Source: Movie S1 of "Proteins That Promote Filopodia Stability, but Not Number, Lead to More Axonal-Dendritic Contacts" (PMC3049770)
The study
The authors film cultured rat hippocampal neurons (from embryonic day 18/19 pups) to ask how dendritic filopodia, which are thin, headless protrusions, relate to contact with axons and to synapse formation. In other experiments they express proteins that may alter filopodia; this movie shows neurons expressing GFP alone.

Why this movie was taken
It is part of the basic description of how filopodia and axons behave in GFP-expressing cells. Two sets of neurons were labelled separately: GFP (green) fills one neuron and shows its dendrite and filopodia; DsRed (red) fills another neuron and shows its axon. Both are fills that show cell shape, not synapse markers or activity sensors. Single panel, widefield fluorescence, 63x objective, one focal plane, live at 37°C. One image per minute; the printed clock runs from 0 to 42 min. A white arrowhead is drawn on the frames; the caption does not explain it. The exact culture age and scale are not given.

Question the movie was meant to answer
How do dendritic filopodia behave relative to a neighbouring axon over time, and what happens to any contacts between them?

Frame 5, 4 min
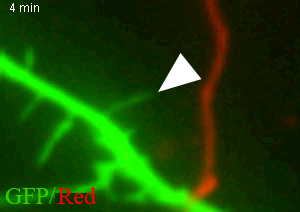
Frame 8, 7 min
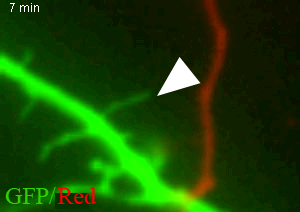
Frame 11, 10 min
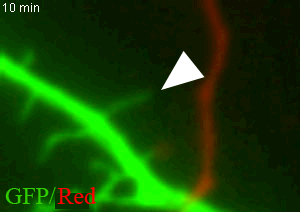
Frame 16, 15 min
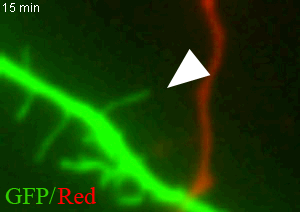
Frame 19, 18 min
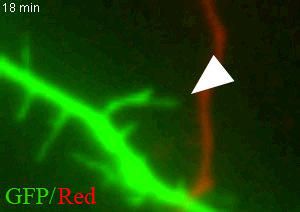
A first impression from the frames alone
The persistent filopodium keeps returning to nearly the same tip position after each excursion. The tip draws back slightly by 4 min. Outside the excursions at 18-20, 23-28 and 36-39 min it then rests at almost the same place, including at 12-17, 21-22, 30-34 and 40-42 min. Many neighbouring protrusions change length or disappear over the same period. Unconstrained growth and shrinkage should let the resting length wander, so this looks like a set point. An adhesion at that position, or a stable proximal actin core with a labile distal part, could explain it (inference). The filopodium is also neither lost nor stabilized by its axon encounters, which a simple 'contact and stay or retract and vanish' picture does not predict.

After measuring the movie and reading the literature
A dendrite feeler keeps returning to one spot
A thin feeler on a nerve cell's dendrite pulled back to nearly the same spot after each of three reaches toward an axon, and its inner part stayed in line while the outer part swung in different directions, as if the shaft were held or stiffened part of the way along.

No marker or perturbation in this movie can show why the filopodium behaves as it does; what follows separates what is seen from what is inferred.

Seen: the arrowed filopodium returns to one place after 3 of 3 excursions. Tracked by green intensity, its tip rests at x=150.0 (SD 1.8), y=94.0 (SD 1.3) px, and 26 of 26 resting frames from 4 min lie within 4 px of that point, although it reaches out to x=221. Drift is a few px. At 0-3 min it rests 7-12 px away. Frames 27/28 and 39/40 are repeated images, so contact times in the second and third excursions are unreliable.

Also seen: the inner shaft keeps its line while the outer part swings through 60 degrees. Path spread across six excursion frames is below 2 px at x=140-148 and 11.6 px at x=180. The distal parts share a pivot near (149,98), far better than the base (3.4 against 14.6 px). But the narrowest point is x=137-140, some 10 px short of the resting tip, in every leave-one-out, and a clear elbow at the tip appears in 5 of 11 excursion frames. The path is pulled 4-6 px aside at 19 and 28 min. The hinge is therefore in the outer third of the shaft, not shown to be the tip.

The first reader proposed an adhesion or a stable inner core. The target cannot decide, because its base hardly moves. One neighbour can: its tip stays within 5 px in 40 of 41 independent frames while its base, within 5 px in only 15 of 41, slides along the dendrite. An outside hold explains this; a stiff core alone does not. I put a hold, on the substrate or an unlabelled cell, at 55% and a core alone at 30%. The neighbour also weakens the reader's contrast with changing neighbours.

In four other movies I measured no full cycle. A fixed tip alone is common (S6 left filopodium, 40 of 40 in-focus frames).

The source uses the movie as an example of transient contact. Figures 1-5 and S1 plot nothing like this; Figure S2 could not be opened. The nearest paper opened, PMC5651867, shows filopodia re-extending in a new direction from an integrin- and vinculin-bearing bend. What is left as new is one GFP-only dendritic filopodium doing so three times beside an axon. Adhesion, PSD-95 and actin markers with interference reflection would decide the cause.

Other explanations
1. Stable inner actin core with a labile outer part, no external attachment: 30%, raised because the spread is least at x=137-140, inside the shaft. Against: the neighbour's fixed tip with a sliding base. Both may act together.
2. The attachment is a nascent synapse or contact on an unlabelled axon: a sub-case of the best explanation, roughly a third of it, not separable here. The source cites zebrafish retraction halting at PSD-95 puncta.
3. Unconstrained length changes returning by chance: under 5%. Rough estimate only: three returns within 3 px over a range of about 100 px, in a filopodium chosen after the fact.
4. Artefact (arrowhead, drift, duplicates, focus): under 5% for the return. The tip is measured in green, and the duplicates fall in excursion frames.
5. Replacement by a new filopodium between frames: 5-8%. The base is swollen or forked in frames 20, 21 and 29, so continuity is inferred.

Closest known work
Nearest, PMC5651867 (passages opened): in myosin-X-expressing cells a filopodium extends, its tip slows and retracts, and a second extension starts at the tip with a sharp, widely distributed change of direction; vinculin, integrin-beta1 and Arp2/3 lie at the bend. Same: persistent bend and re-extension at a new angle. Differs: myosin-X expression; repeated return to one point over about 40 min was not in the passages read. What is left as new is the setting: a GFP-only dendritic filopodium doing this three times beside an axon.
Zebrafish tectal work (source refs 36/57), known only from the source's sentence, originals not opened: retraction halts at a PSD-95 punctum.
PMC3788765 (passages opened): hippocampal dendritic filopodia protrude repetitively from different sites; no tip set point in those passages.
PMC4167701, PMC6345628, PMC9998662, PMC3369929: search-result openings only, not opened; shaft or tip adhesions, dendritic filopodia actin and pivoting filopodia as known subjects.

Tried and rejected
Red phase correlation followed the arrowhead and was replaced by axon centroid and dendrite edge. First ridge tracer crashed, fixed in a check. 'Hinge exactly at the resting tip' was dropped: waist at x=137-140 and elbow in 5 of 11. 'Unique to the arrowed filopodium' was dropped: the neighbour has a fixed tip. 'Two-frame contacts' at 26-27 and 38-39 min were dropped: repeated images. The noisy neighbour base trace of a check was replaced by a least-cost path to the dendrite. S6 middle/right tip traces not used.

